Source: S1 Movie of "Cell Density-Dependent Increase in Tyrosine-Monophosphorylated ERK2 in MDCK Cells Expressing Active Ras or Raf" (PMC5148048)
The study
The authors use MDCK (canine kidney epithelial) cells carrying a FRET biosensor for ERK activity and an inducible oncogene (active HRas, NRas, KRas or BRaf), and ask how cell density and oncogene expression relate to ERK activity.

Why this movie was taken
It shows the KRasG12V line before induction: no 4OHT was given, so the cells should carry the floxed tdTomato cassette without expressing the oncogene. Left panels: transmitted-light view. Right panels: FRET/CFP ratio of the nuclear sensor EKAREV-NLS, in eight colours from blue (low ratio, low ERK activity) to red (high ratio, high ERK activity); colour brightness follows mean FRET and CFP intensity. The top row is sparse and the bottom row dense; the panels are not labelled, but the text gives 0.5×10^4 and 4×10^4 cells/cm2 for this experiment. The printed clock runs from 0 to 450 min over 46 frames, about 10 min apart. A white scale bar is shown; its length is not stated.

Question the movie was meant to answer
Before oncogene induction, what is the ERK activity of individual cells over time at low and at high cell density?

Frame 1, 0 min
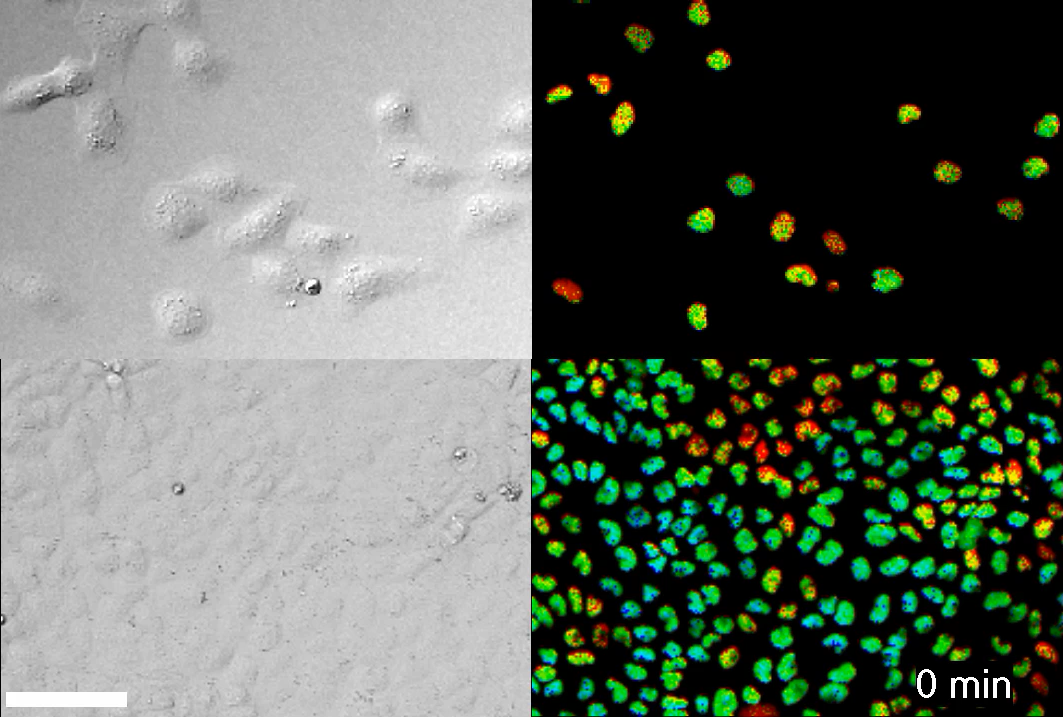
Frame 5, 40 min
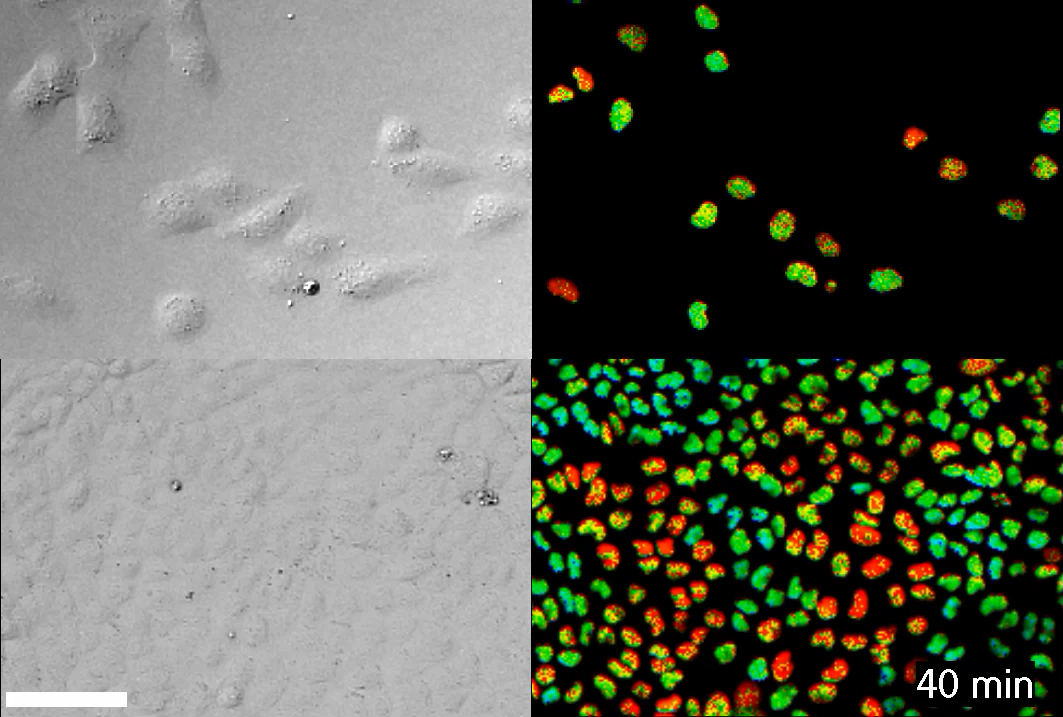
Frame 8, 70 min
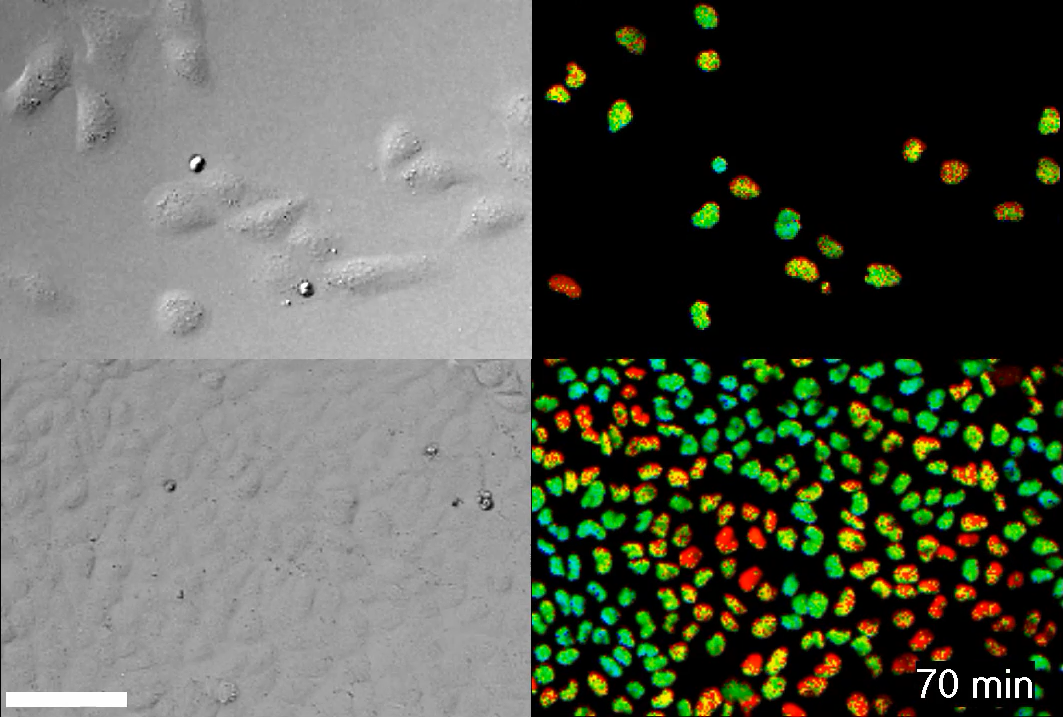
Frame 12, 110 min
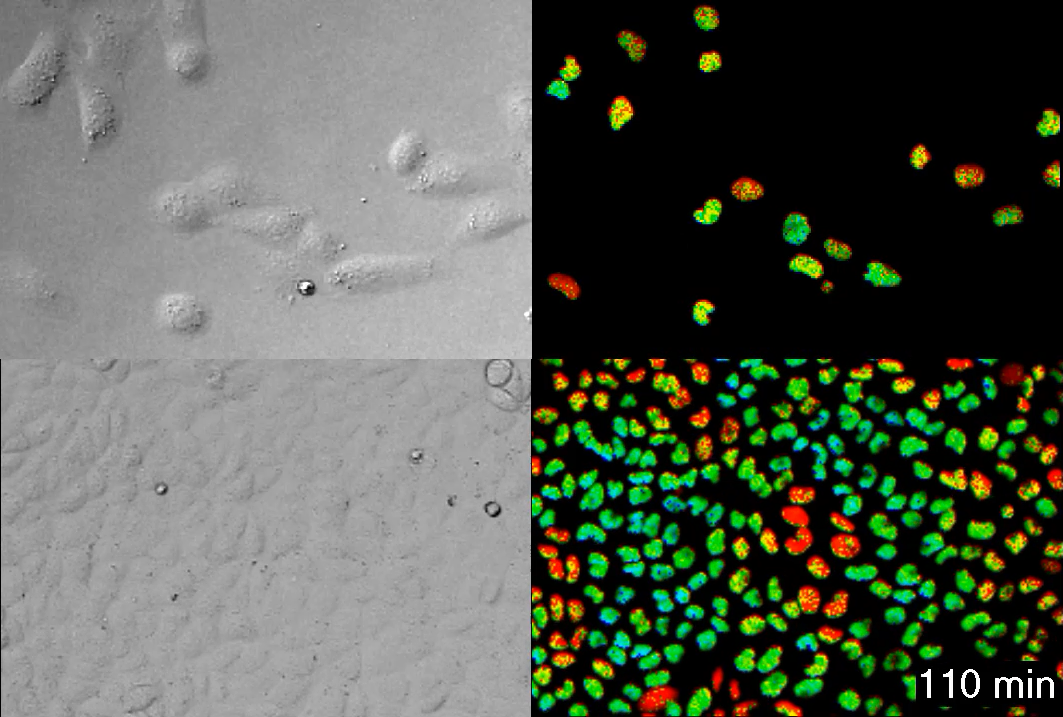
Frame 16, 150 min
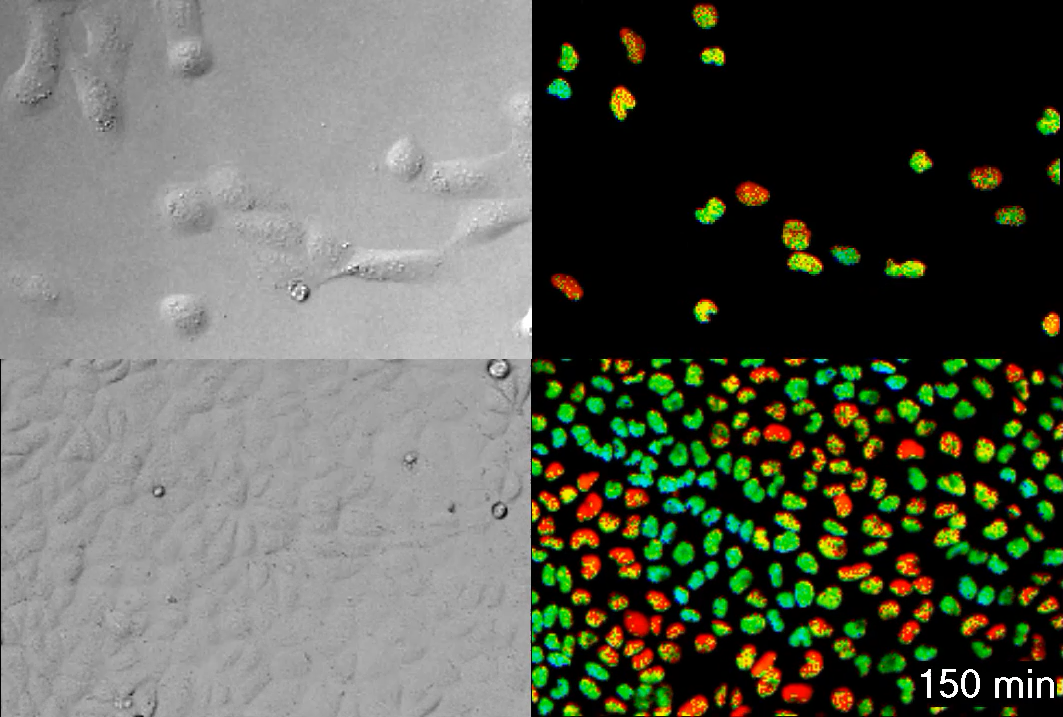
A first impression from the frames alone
ERK baselines move in opposite directions at the two densities. Seen: dense nuclei begin mostly low to intermediate and end mostly intermediate to high, with almost no low nuclei left by 450 min, whereas most sparse cells ease down. The density ranking at 0 min is therefore reversed later. Inference: accumulated ligand in the crowded well, recovery from a medium change, light stress or leaky KRas could contribute, but a shared illumination effect alone would not readily give opposite trends. The result of a density comparison would depend on when it is read.

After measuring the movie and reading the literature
Crowded cells' ERK signal climbs during imaging
In the one film of uninduced kidney cells, the ERK sensor colour rose in 48 of 55 followed cells of the crowded field over 7.5 hours, while only about 7 of 15 sparse cells clearly fell, so which field looked more active depended on when it was read.

What cannot be tested comes first: there are no raw channels, replicate wells, handling times or inhibitor. Cause and mechanism are therefore open, and everything below concerns one dense and one sparse field.

The movie is offered as evidence that crowded uninduced MDCK cells have low ERK activity. At the first frame they do. On a blue-to-red index, the dense mean then climbs from 0.53 to 0.76, and low nuclei fall from 55% to 1%. It rises in 48 of 55 tracked nuclei, in 16 of 16 blocks of the field and in all four brightness quarters. A bump near 60 min and a dip near 120 min suggest collective waves on a slower climb.

The sparse half of the claim is weak. The mean falls from 0.74 to 0.60, but only 7 of 15 cells fall by 0.1 or more and 8 are flat. Two of six regions rise slightly. Dense exceeds sparse in 26 of 46 frames, in all from 260 min, if both rows share a colour window, which is not stated.

Several measurements go against a general claim. In the second movie, after induction, both densities fall and dense exceeds sparse in 0 of 46 frames. Three of four fields thus drift down, so a small shared drift could explain part of the sparse decline. The brightness-colour correlation in dense cells shifts upward in both movies, hinting at a background or optical change, although in the second movie this accompanies a fall rather than a rise.

The paper plots the stronger half: its dense heatmap, in absolute ratios, warms with time, yet the text mentions only suppression. Its sparse rows do not decline as a group: 2 of 5 fall, 3 of 5 rise, with a late mean near 1.22 by eye, at or above the dense cells. On the authors' scale the densities converge; reversal is not established. Snapshots and blots from other wells keep dense lower.

The favoured explanation is a real ERK rise as the monolayer leaves a quiet state, perhaps after handling or through EGFR ligand; EGF maintains basal ERK in serum-starved MDCK. That is inference. Density-dependent pulses and MDCK waves are known. What remains new is a time trend that the source shows without describing, and a caution, for this field, that a density comparison depends on when it is read.

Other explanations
1) Background or optical change in the dense field (about 20%). For: brightness-hue correlation becomes more positive in both movies; red-blue fringe from channel misregistration grows in all four fields, most in S1 sparse, 0.19 to 0.32. Against: 16 of 16 blocks and all brightness quarters rise, and in S2 dense the same correlation shift comes with a fall, not a rise. Raw channels needed. 2) Chance phase of collective waves in a single field (about 10%). For: bump and dip over 0-120 min, one field only. Against: 16 of 16 blocks rise and low nuclei fall to 1%. 3) Shared bleaching or illumination drift (about 5%). Against: brightness rises; S2 falls at both densities. A shared downward drift, if present, could explain part of the sparse decline, since 3 of the 4 fields fall. 4) Leaky KRasG12V (about 5%). Against: no 4OHT, no evident KRas band without it (Fig 1C), sparse cells do not rise. Light stress or temperature/medium recovery in dense cells is not separable from the main reading. Different colour windows in the two rows would not change the trends but could create or remove the crossing.

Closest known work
Nearest, opened: PMC5148048, the source; its Fig 2B plots the dense warming, but the text reports stable suppression. Opened in passages: PMC6387119, a review: density sets ERK pulse frequency in NRK cells, and spontaneous waves run in MDCK sheets; same dynamics, no baseline drift. PMC8548211: EGF maintains basal ERK in serum-starved MDCK; a possible route, not a drift. PMC7395546: keratinocyte basal and pulsed ERK change over days and with density; other cells and time scale. Abstract only: PMC4337632, PMC6220176. What is left as new: a described time trend in a dense uninduced MDCK field, and a possible time-dependent density ranking, in one field. Ten title-and-abstract searches found no such report; Aoki 2013, cited for density-dependent pulses, was not opened.

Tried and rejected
Edge misregistration: eroded cores keep both trends. Defocus: boundary sharpness flat. Brightness as sole cause: all brightness quarters rise, and matched-brightness nuclei go from 0.46 to 0.71. One region dominating: 16 of 16 blocks rise. Turnover of cells: tracked cells agree. One odd sparse cell: removing it leaves the crossing. Not rejected: dense-field background change. Failed or incomplete: only 2 of 5 published sparse rows could be matched; figure pixels were unavailable to scripts, so heatmaps were read by eye. Red saturation truncates late dense values and would understate the rise.

